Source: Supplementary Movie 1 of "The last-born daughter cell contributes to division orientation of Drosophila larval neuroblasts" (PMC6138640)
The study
The authors film neuroblasts, the stem cells of the larval fly brain, in cultured whole brains. They use live imaging, laser ablation and genetics to ask what sets the orientation of the division axis from one cell cycle to the next. A neuroblast divides unequally; its smaller daughter is called a ganglion mother cell (GMC).

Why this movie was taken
It illustrates the imaging of a whole neuroblast volume over time, used to measure division axes in three dimensions from cell shape at telophase. No ablation or RNAi is described for this movie. The neuroblast expresses PH::GFP, a plasma membrane marker (binds PI(4,5)P2), driven by Worniu-GAL4; it is shown in grey. Left: x y view. Middle: orthogonal slice along the y axis of the left panel. Right: 3D reconstruction of the neuroblast, cut in half through its division axis. The printed clock (hh:mm:ss) runs from 00:00:00 to 02:44:30; 48 frames, consistent with one every 210 s. Scale bar 5 µm.

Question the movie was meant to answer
How do the shape of the neuroblast and the direction of its divisions behave in three dimensions over time?

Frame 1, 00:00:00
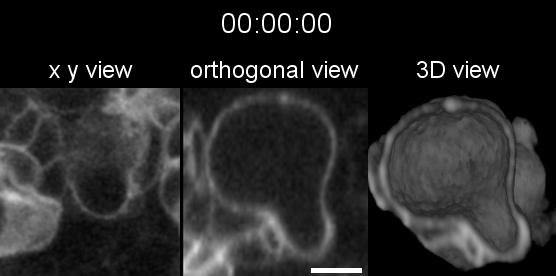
The central cell is a neuroblast, a stem cell of the larval fly brain. In such cells, cortical polarity proteins (Par/aPKC apically; Miranda, Prospero and Numb basally) and the Pins/Mud spindle-anchoring machinery normally align each division, so that a large neuroblast renews itself and a small GMC buds off basally, inheriting the differentiation factors. Successive GMCs tend to leave from nearly the same side, so something must carry the axis across interphase. By following the whole cell volume, this movie tests how consistent that axis is. PH::GFP marks only the plasma membrane, so polarity, spindle and chromosomes must be inferred from shape.

At the start, the neuroblast is strongly asymmetric: a rounded body about 12 µm across narrows into a lobe about 5 µm wide. The two share one open interior, with no membrane between them in the orthogonal slice or the cutaway, so no daughter has been separated. The lobe could be a GMC budding during early cytokinesis, or an extension of an interphase neuroblast moulded by its neighbours; one frame cannot decide. Furrow closure within minutes would support the first, rounding up the second. The small, brightly outlined cells packed against the lobe's flank are probably earlier progeny that retain inherited PH::GFP.

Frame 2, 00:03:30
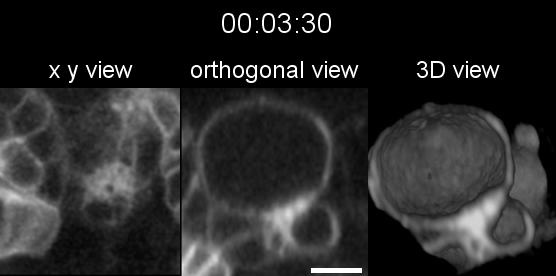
The neuroblast has divided asymmetrically, which settles the earlier question: the lobe was a GMC budding off in cytokinesis, not an interphase extension. Within 3.5 minutes its open neck has closed, leaving a rounded GMC about 4–5 µm across against a neuroblast about 13 µm wide. Ingression this fast fits an actomyosin ring contracting at a furrow displaced toward the basal side, as known in these cells; the ring itself is unlabelled.

PH::GFP is now strongest where the neuroblast, new GMC and neighbouring progeny meet. In the x y view the patch is about as wide as the GMC and speckled with dark gaps, so it is probably densely packed membrane rather than one flat sheet, perhaps with PI(4,5)P2 enrichment as well. Closure of the furrow need not mean abscission, which this marker cannot show. The GMC sits beside the presumed older progeny, giving the first division axis against which the next can be compared.

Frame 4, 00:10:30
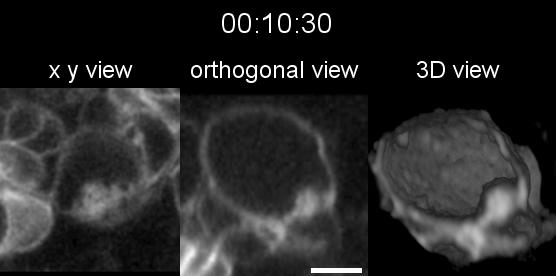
The neuroblast is leaving mitosis and settling against its new daughter. It stays about 12–13 µm across, but trades its smooth round outline for flatter sides and a taper toward the GMC, as expected when cortical tension falls after cytokinesis. Meanwhile the GMC loses its crisp round profile and appears flattened against the neuroblast, though a shift in the optical section may exaggerate this.

The membrane at their interface is being remodelled. By 00:07:00 the PH::GFP-rich patch bulges into the neuroblast's territory, and at 00:10:30 it remains a ragged clump about 3 µm wide with small dark gaps. It is probably a tuft of membrane extensions growing from the new contact: in another neuroblast filmed for this study, such extensions form at the neuroblast–GMC interface within minutes of division and resolve into packed lobes at higher resolution. Folds left by furrow closure or endocytosed membrane are alternatives, and which of the two cells extends the membrane cannot be told here. The interface still marks where the last daughter left.

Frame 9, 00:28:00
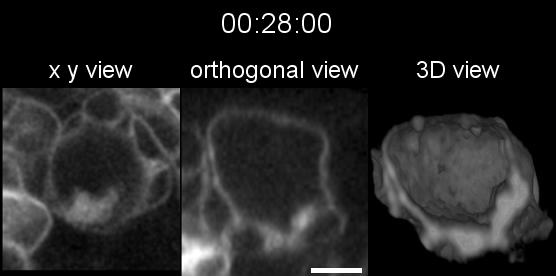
The neuroblast is now in interphase, its soft cortex yielding to its surroundings: the domed outer surface flattens, corners form, and the base tapers between the small cells beneath it. It has not rounded up and no new furrow appears, so it has not re-entered division. Low actomyosin tension after mitotic exit, together with adhesion to neighbours, probably explains this, though neither is labelled.

The GMC persists as a distinct cell. At 00:21:00 it shows a clear outline about 6 µm wide, joined to the neuroblast along a continuous PH::GFP-rich band. The clump looks flatter from about 00:14:00, then is ragged again in the x y view by 00:24:30–00:28:00. The membrane extensions therefore probably persist and keep changing shape, passing in and out of the section, rather than dispersing into a smooth sheet. The interface stays at the basal side throughout, so the last division site remains a physical landmark well into interphase; whether the neuroblast reads it cannot be told here.

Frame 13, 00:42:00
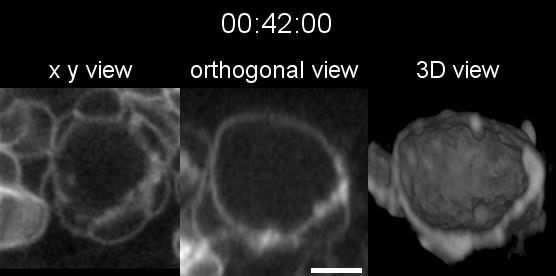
The neuroblast is rounding up, probably on its way into its next mitosis. In the orthogonal slice most corners and the tapered base give way to a smooth curve about 12–13 µm across, although the flank facing the progeny is still flat. The change is gradual: the far side and base smooth out by 00:35:00, and the contact flank starts to give way by 00:42:00. Cells entering mitosis typically round by raising actomyosin cortical tension and internal pressure, though neither is labelled here. Cell growth or a shifted section could contribute, but the cutaway volume rounds too.

The contact with the small cells shows the mechanical change. At 00:31:30–00:38:30 the PH::GFP-rich interface still indents the neuroblast; by 00:42:00 it lies along a straight, slanting contact and the adjoining small cell, probably the recent GMC, is squeezed into a thin wedge. The neuroblast now appears to be the stiffer partner. The bright membrane thins into a longer band, probably because its extensions are being retracted or pressed into the rounding surface. No furrow or elongation yet reveals the next axis.

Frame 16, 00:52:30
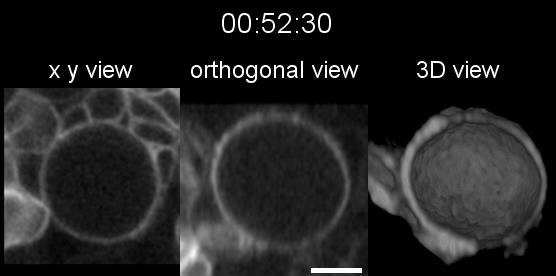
The neuroblast has completed mitotic rounding and is probably in prometaphase or metaphase, though chromosomes and spindle are unlabelled. The progeny-facing flank is the last to yield: a blunt corner remains at 00:45:30, most of the change comes by 00:49:00, and at 00:52:30 the cell is almost circular in both sections, about 13 µm across. A uniformly contractile cortex and rising internal pressure would produce this.

The membrane itself becomes polarised as the cell rounds. PH::GFP along the face turned away from the GMC side rises by nearly half, while the basal membrane dims to about half and its bright patch smooths out. This fits other fly neuroblasts, where membrane features move toward the apical pole from prophase and stay there through metaphase [PMC8174105]. The neuroblast also displaces its small neighbours: the probable GMC narrows to a crescent by 00:49:00 and then leaves the x y section. Some progeny and bright membrane persist near the base.

A sphere offers no long axis to orient a spindle, so the coming division probably relies on cortical polarity or contact cues. No furrow has formed.

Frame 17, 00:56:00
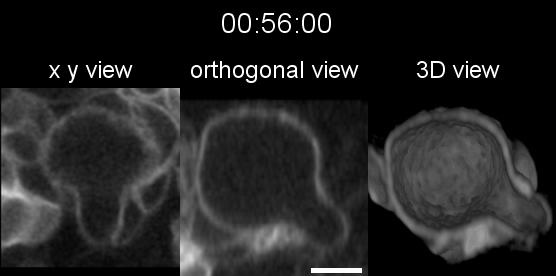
The neuroblast is dividing again, about 56 minutes after the first GMC budded, and again very unequally. Within 3.5 minutes the sphere has pushed out a lobe about 4 µm wide, while its main body narrows to about 12 µm in the orthogonal slice. Both sections and the cutaway show one continuous interior, so this is early cytokinesis with the neck still open. Anaphase must have begun since the last frame, which supports my metaphase reading.

The outline turns inward where body meets lobe, marking an off-centre furrow. In other fly neuroblasts, polarity and spindle cues clear myosin from the apical cortex about a minute before the basal cortex, letting the apical side expand more [PMC5680339]; that probably happens here, unlabelled.

The lobe emerges at the base, with PH::GFP-rich membrane and probable earlier progeny against its flanks. Judged from the two sections, it points roughly 25° (give or take about 10°) from the first. The axis therefore roughly returns to the progeny side despite complete rounding, consistent with a cue kept through interphase, such as the daughter contact or an internal landmark.

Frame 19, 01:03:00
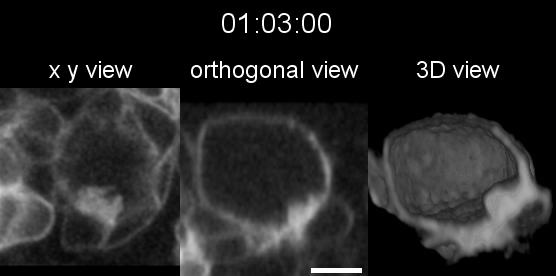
The neuroblast has separated its second GMC and is already relaxing out of mitosis. The open neck closes by 00:59:30, leaving a round GMC about 4 µm across beside a nearly spherical neuroblast about 12 µm wide. By 01:03:00 the neuroblast has flattened sides and a corner, and in the x y view the GMC is angular, as expected when mitotic cortical tension falls and neighbours mould both cells.

The new interface repeats the first division's sequence. It is a thick, fairly smooth PH::GFP-rich band in the orthogonal view at 00:59:30; one frame later a patch bulges into the neuroblast in both sections and the cutaway. This is therefore a real, recurring structure, probably the membrane extensions that neuroblasts form at the contact with their last-born GMC. Basally directed membrane movement in anaphase, known from other neuroblasts [PMC8174105], could supply it with membrane; PI(4,5)P2 enrichment could add to the signal.

The newest GMC and its interface again mark the progeny side. Abscission remains unresolved.

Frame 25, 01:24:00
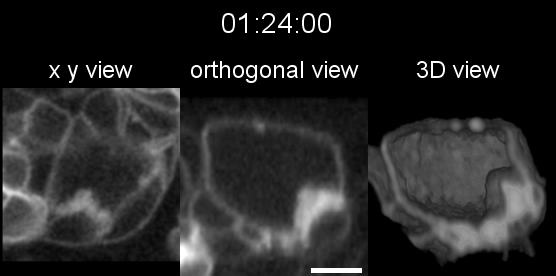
The neuroblast is in interphase, and its soft body now moulds around its daughter. Between 01:03:00 and 01:24:00 its outer surface flattens and its flank above the GMC straightens, squaring off mainly in the last frame. The probable newest GMC, first bulging outside that flank, ends up nested in a pocket of the neuroblast. The smaller cell keeps its curved shape, so it is now probably the stiffer partner, the reverse of the situation at mitotic rounding.

The interface reorganises too. The irregular PH::GFP-rich patch grows into a cap up to about 2–3 µm thick over the GMC's inner face, while the neuroblast's adjoining flank dims. The cap is smooth against the GMC and lumpy toward the neuroblast, as expected for membrane extensions projecting from the contact into the neuroblast's territory. Which cell they belong to cannot be told with one marker in both; elsewhere, progeny filopodia are seen reaching along the neuroblast [PMC8174105]. Membrane may have moved from flank to cap, but intensity alone cannot show it.

The contact persists well into interphase, so it could carry positional information to the next division; nothing here tests that.

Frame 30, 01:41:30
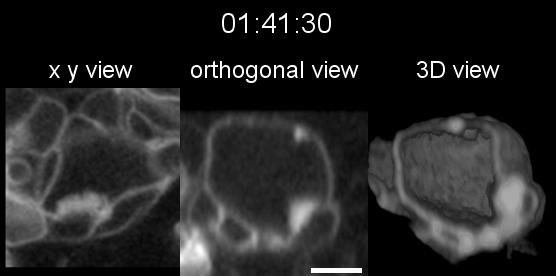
The neuroblast is still in interphase, but it is probably beginning to tighten toward a third mitosis. In the orthogonal view it narrows from nearly 14 µm to about 12.5 µm, and the flank above the GMC, straight or angular until 01:38:00, bows outward at 01:41:30. The outer surface stays flat and the x y outline angular, so rounding is only partial. At the same age, about 45 minutes after budding, the first cycle was already almost round, so this cycle is running more slowly. Rising cortical tension would explain the narrowing, though a shifted section could mimic one flank's change.

The PH::GFP-rich membrane over the GMC condenses. By 01:31:00 the cap has gathered into a clump, leaving a thin membrane along the lower contact, and by 01:41:30 it is a wedge with about a third of the earlier bright area in the orthogonal section. In the x y view the irregular peak lowers into a broad band with a comb-like fringe facing the neuroblast, so much of it has spread or moved rather than vanished, and the fringe supports separate membrane extensions. The GMC remains nested against the neuroblast, so the contact landmark persists.

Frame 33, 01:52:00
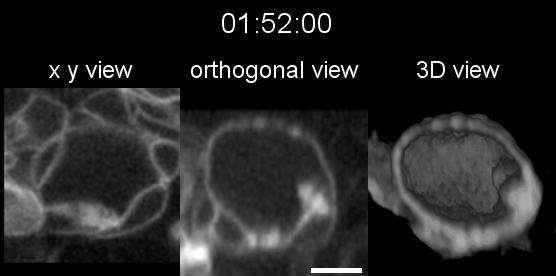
The neuroblast is continuing to round toward mitosis and now presses its daughter flat, so stiffness seems to be shifting back to the larger cell. In the orthogonal view the squared outer shoulders become a smooth dome by 01:52:00. The probable GMC's convex contact flattens into a straight, slanting membrane, and in the x y view the arched PH::GFP-rich interface sinks toward a flat band above a thin wedge of cell. Rising actomyosin tension probably drives this, though the base still tapers and rounding is incomplete.

The membrane extensions at the contact are being rearranged rather than steadily lost. In the orthogonal view they gather into a knob by 01:48:30, then a forked clump projecting about 3 µm into the neuroblast's territory, with thin membrane below. The fork suggests separate lobes, as expected for extensions; flattening the contact may simply bunch them together.

No furrow has formed 56 minutes after the second budding, so this cycle is already running longer than the last.

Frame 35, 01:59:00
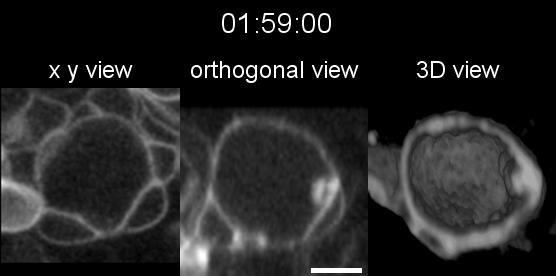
The neuroblast has entered the fast phase of mitotic rounding and is probably in prophase or prometaphase, although its chromosomes are unlabelled. Between 01:55:30 and 01:59:00 its angular x y outline swells into a rounded dome, and the cutaway rounds too. A cusp still wedges between two small neighbours and the orthogonal base stays flat, so rounding is incomplete. As in the previous cycle, rising actomyosin tension and internal pressure probably drive this.

The contact membrane is pulled smooth at the same time. In the x y view the PH::GFP-rich band thins and becomes ragged, then gives way to a single fine line; a slightly shifted section could contribute. In the orthogonal view the forked clump shrinks to a knob about 2 µm tall, with a dark cleft separating it from the contact membrane. That cleft favours folded membrane or a protrusion over PI(4,5)P2 enrichment alone. The probable GMC there is squeezed to a sliver. No furrow yet shows the third axis.

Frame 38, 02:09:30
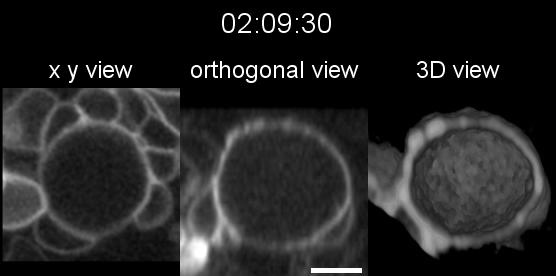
The neuroblast has completed its third mitotic rounding and is probably in prometaphase or metaphase, though chromosomes and spindle are unlabelled. The cusp between its neighbours blunts by 02:02:30 and is gone by 02:06:00; the last corners follow, leaving a circular x y outline at 02:09:30. The orthogonal profile remains slightly wider than tall, about 13 by 12 µm, with one straight flank. Rising cortical tension and pressure probably push the base outward, pressing the probable GMC into a crescent beneath a now convex contact.

The membrane is shifting from the GMC side to the opposite, apical side. The PH::GFP-rich knob leaves the orthogonal section by 02:02:30 and its counterpart in the cutaway by 02:06:00, while the membrane across the cell from the GMC brightens and its bright spots gather there. The same polarisation accompanied the previous rounding and fits the apically directed, actin-dependent membrane movement of prophase in other neuroblasts [PMC8174105]. The bright side opposite the contact thus hints at the coming axis before any furrow forms, 73.5 minutes after the second budding.

The tuft of extensions is therefore unlikely to carry the axis as an intact landmark, whereas the flattened contact with progeny remains. In another neuroblast of this study the polarity protein Baz was absent from the cortex in interphase and reappeared only with rounding, while a centriole stayed apical; the contact or the apical centrosome are thus better candidates than a lasting polarity crescent.

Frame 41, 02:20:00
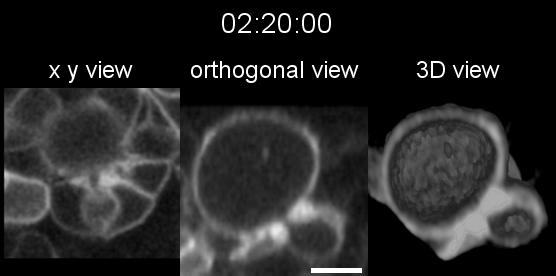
The neuroblast has divided a third time, again very unequally. It stays round at 02:13:00, then by 02:16:30 lengthens toward the base, with a shallow inward bend beside the bright basal membrane, probably late anaphase with furrowing starting. By 02:20:00 a GMC about 5 µm wide sits beside a neuroblast about 12 µm across, and the neck looks closed or nearly so. The neuroblast's smaller, blurred x y profile reflects a different section level, not shrinkage.

The GMC again emerges on the basal, progeny side, near where the previous daughter was squeezed. Judged from the two sections, its direction is roughly 15° from the second division and 20–25° from the first, each uncertain by 10° or more, so the axis is roughly retained through a second complete rounding. Elongation begins 80.5 minutes after the second budding, so this cycle is longer.

PH::GFP reverses its polarity with the division. The apical crescent opposite the progeny is brightest at 02:13:00–02:16:30, about one and a half times its level before rounding, then fades by 02:20:00 as thick bright membrane appears on both sides of the new contact. This fits the basally directed membrane movement of anaphase known from other neuroblasts [PMC8174105], combined with neighbouring progeny membranes.

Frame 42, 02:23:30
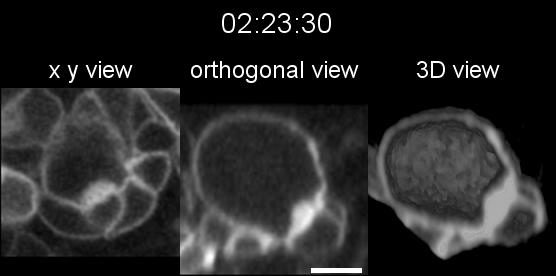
The neuroblast has finished separating its third GMC and is relaxing out of mitosis. In the orthogonal view its round outline gains a straight flank and a corner beside the GMC, and its base settles around the small progeny, dipping between an older cell and the new GMC. The x y profile becomes pear-shaped, narrowing between neighbours, although the section level has also changed. Falling cortical tension with renewed moulding by neighbours would explain this, as after the earlier divisions.

The new contact has reorganised within one frame. The two PH::GFP-rich masses flanking a dim gap give way to a continuous patch, about 2 µm thick, that spans the GMC's inner face and bulges into the neuroblast. The neck is therefore probably closed, though abscission remains unresolved. This bulge now follows all three divisions, which ties the growth of membrane extensions at the newest GMC contact to mitotic exit. Membrane arriving basally during anaphase may supply them.

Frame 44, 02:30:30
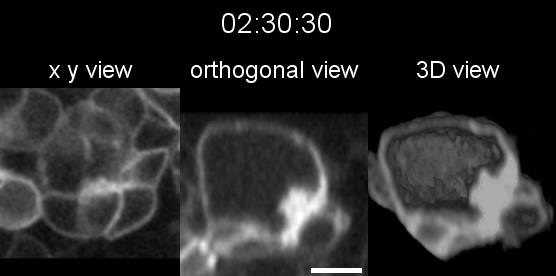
The neuroblast is spreading into its interphase shape while membrane continues to accumulate at its newest daughter. In the orthogonal view its far flank straightens and its outer surface and base flatten, making a nearly square profile about 12 µm across. The flank above the GMC instead bows outward, so its straight edge at 02:23:30 was temporary. Falling cortical tension probably acts together with uneven support from neighbours.

The interface enlarges in two steps: a smooth, thicker cap by 02:27:00, then a lobed clump projecting about 3 µm into the neuroblast by 02:30:30. The brightest area grows by more than half over the interval. The GMC's side stays smoothly curved while the lobes point into the neuroblast's territory, as expected for extensions growing from the contact; which cell supplies them remains open. The neuroblast's flank just above the clump stays bright rather than fading, so there is no clear sign that this membrane is drained from the flank. The hazy x y profile probably reflects a grazing section, not a new furrow.

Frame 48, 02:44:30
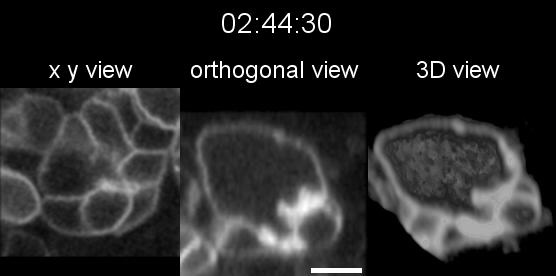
The neuroblast is settling into interphase, moulding itself around its progeny without rounding or forming a new furrow. In the orthogonal view its square profile becomes tapered: the far flank slants inward, the bowed flank above the GMC straightens by 02:41:00, and the base dips between the round GMC and an older cell that indents it. As before, a cortex softened after mitosis probably explains this.

The membrane extensions stay in place but change shape. The clump has spiky projections in the x y view near 02:34:00; its brightest part then shrinks by about a third to a slanting band and ends as a lobed cap. Its thick stem beside the GMC thins to a fine membrane, while bright membrane appears at the base, so the total bright area hardly changes. The flank above the GMC dims at the same time. Movement of membrane along the contact could explain this, but endocytosis or a changing section could contribute.

Across three divisions, the neuroblast repeatedly rounded yet budded toward its progeny, each axis within roughly 15–25° of the others. That fits a cue retained through interphase, but cannot separate contact with the last daughter from an internal cue such as the apical centrosome.

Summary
The neuroblast works as a repeating asymmetric divider: it rounds up, buds a small GMC toward its existing progeny, then softens and moulds around them. The movie opens in cytokinesis (00:00:00), with the neck closed by 00:03:30. Further GMCs bud at 00:56:00 (closed by 00:59:30) and about 02:16:30 (probably closed by 02:23:30). The neuroblast stays about 12–13 µm wide and each GMC about 4–5 µm. Between divisions its outline turns angular and yields to neighbours (00:28:00, 01:24:00); before the next it becomes nearly spherical (00:52:30, 02:09:30) and flattens the probable GMC.

Changing actomyosin tension probably drives this alternation, and polarity with off-centre furrowing the unequal size, as known from other neuroblasts [PMC5680339]. Neither is labelled here. The membrane has its own cycle: PH::GFP-rich extensions grow at the new contact after every division, persist through much of interphase and disappear as the cell rounds, while the membrane opposite the progeny brightens. A contact with progeny remains throughout.

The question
The movie answers partly. Shape is clear: the neuroblast cycles between angular interphase (01:24:00, 02:44:30), a mitotic near-sphere (00:52:30, 02:09:30) and unequal budding (00:00:00, 00:56:00, 02:16:30–02:20:00). The sections and cutaway agree, so this is a change of the whole cell. Direction is roughly constant: all three GMCs leave on the basal, progeny side. Judged from the two sections, successive axes differ by roughly 25° and 15°, each uncertain by 10° or more and not corrected for rotation of the cell. The axis is therefore approximately retained although rounding twice erases any obvious long axis, probably by a cue other than overall cell shape. One cell gives only two intervals, and without perturbation the movie cannot separate contact from an internal cue. In other neuroblasts of this study, the Baz crescent is absent in interphase while a centriole stays apical, and one neuroblast whose last GMC was ablated divided at a visibly tilted axis; contact and centrosome are both live candidates.

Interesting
First, a PH::GFP-rich clump forms at the neuroblast–GMC contact after each division (00:10:30, 01:24:00, 02:30:30). It matches the plasma membrane extensions described at this interface in another neuroblast of the study, and Cindr::GFP marks such extensions too. Its recurrence is fairly certain; which cell makes it and what it does are not. Separate labelling of the two cells and electron microscopy would tell.

Second, PH::GFP polarises toward the apical side at each rounding (00:52:30, 02:13:00) and returns to the basal contact at division. This agrees with the membrane polarity cycle of other neuroblasts [PMC8174105]. The intensity change is clear in one section, the flow itself is inferred; faster imaging of the whole surface with a polarity marker would test whether it predicts the next axis.

Third, the softer partner seems to switch: the neuroblast moulds around its GMC in interphase (01:24:00) but squeezes it when rounding (00:49:00, 02:09:30). The shape change is clear, the stiffness inference moderate. Myosin imaging, laser cuts of the cortex and acute myosin inhibition would test it.

Fourth, the second cycle lasts about 80 minutes against 56 for the first. Type I neuroblasts in culture average about 1.3 hours [PMC3832664], and another neuroblast of this study took about two hours, so natural variation could suffice; stress from culture or light is not excluded. Many neuroblasts filmed at different light doses would tell.

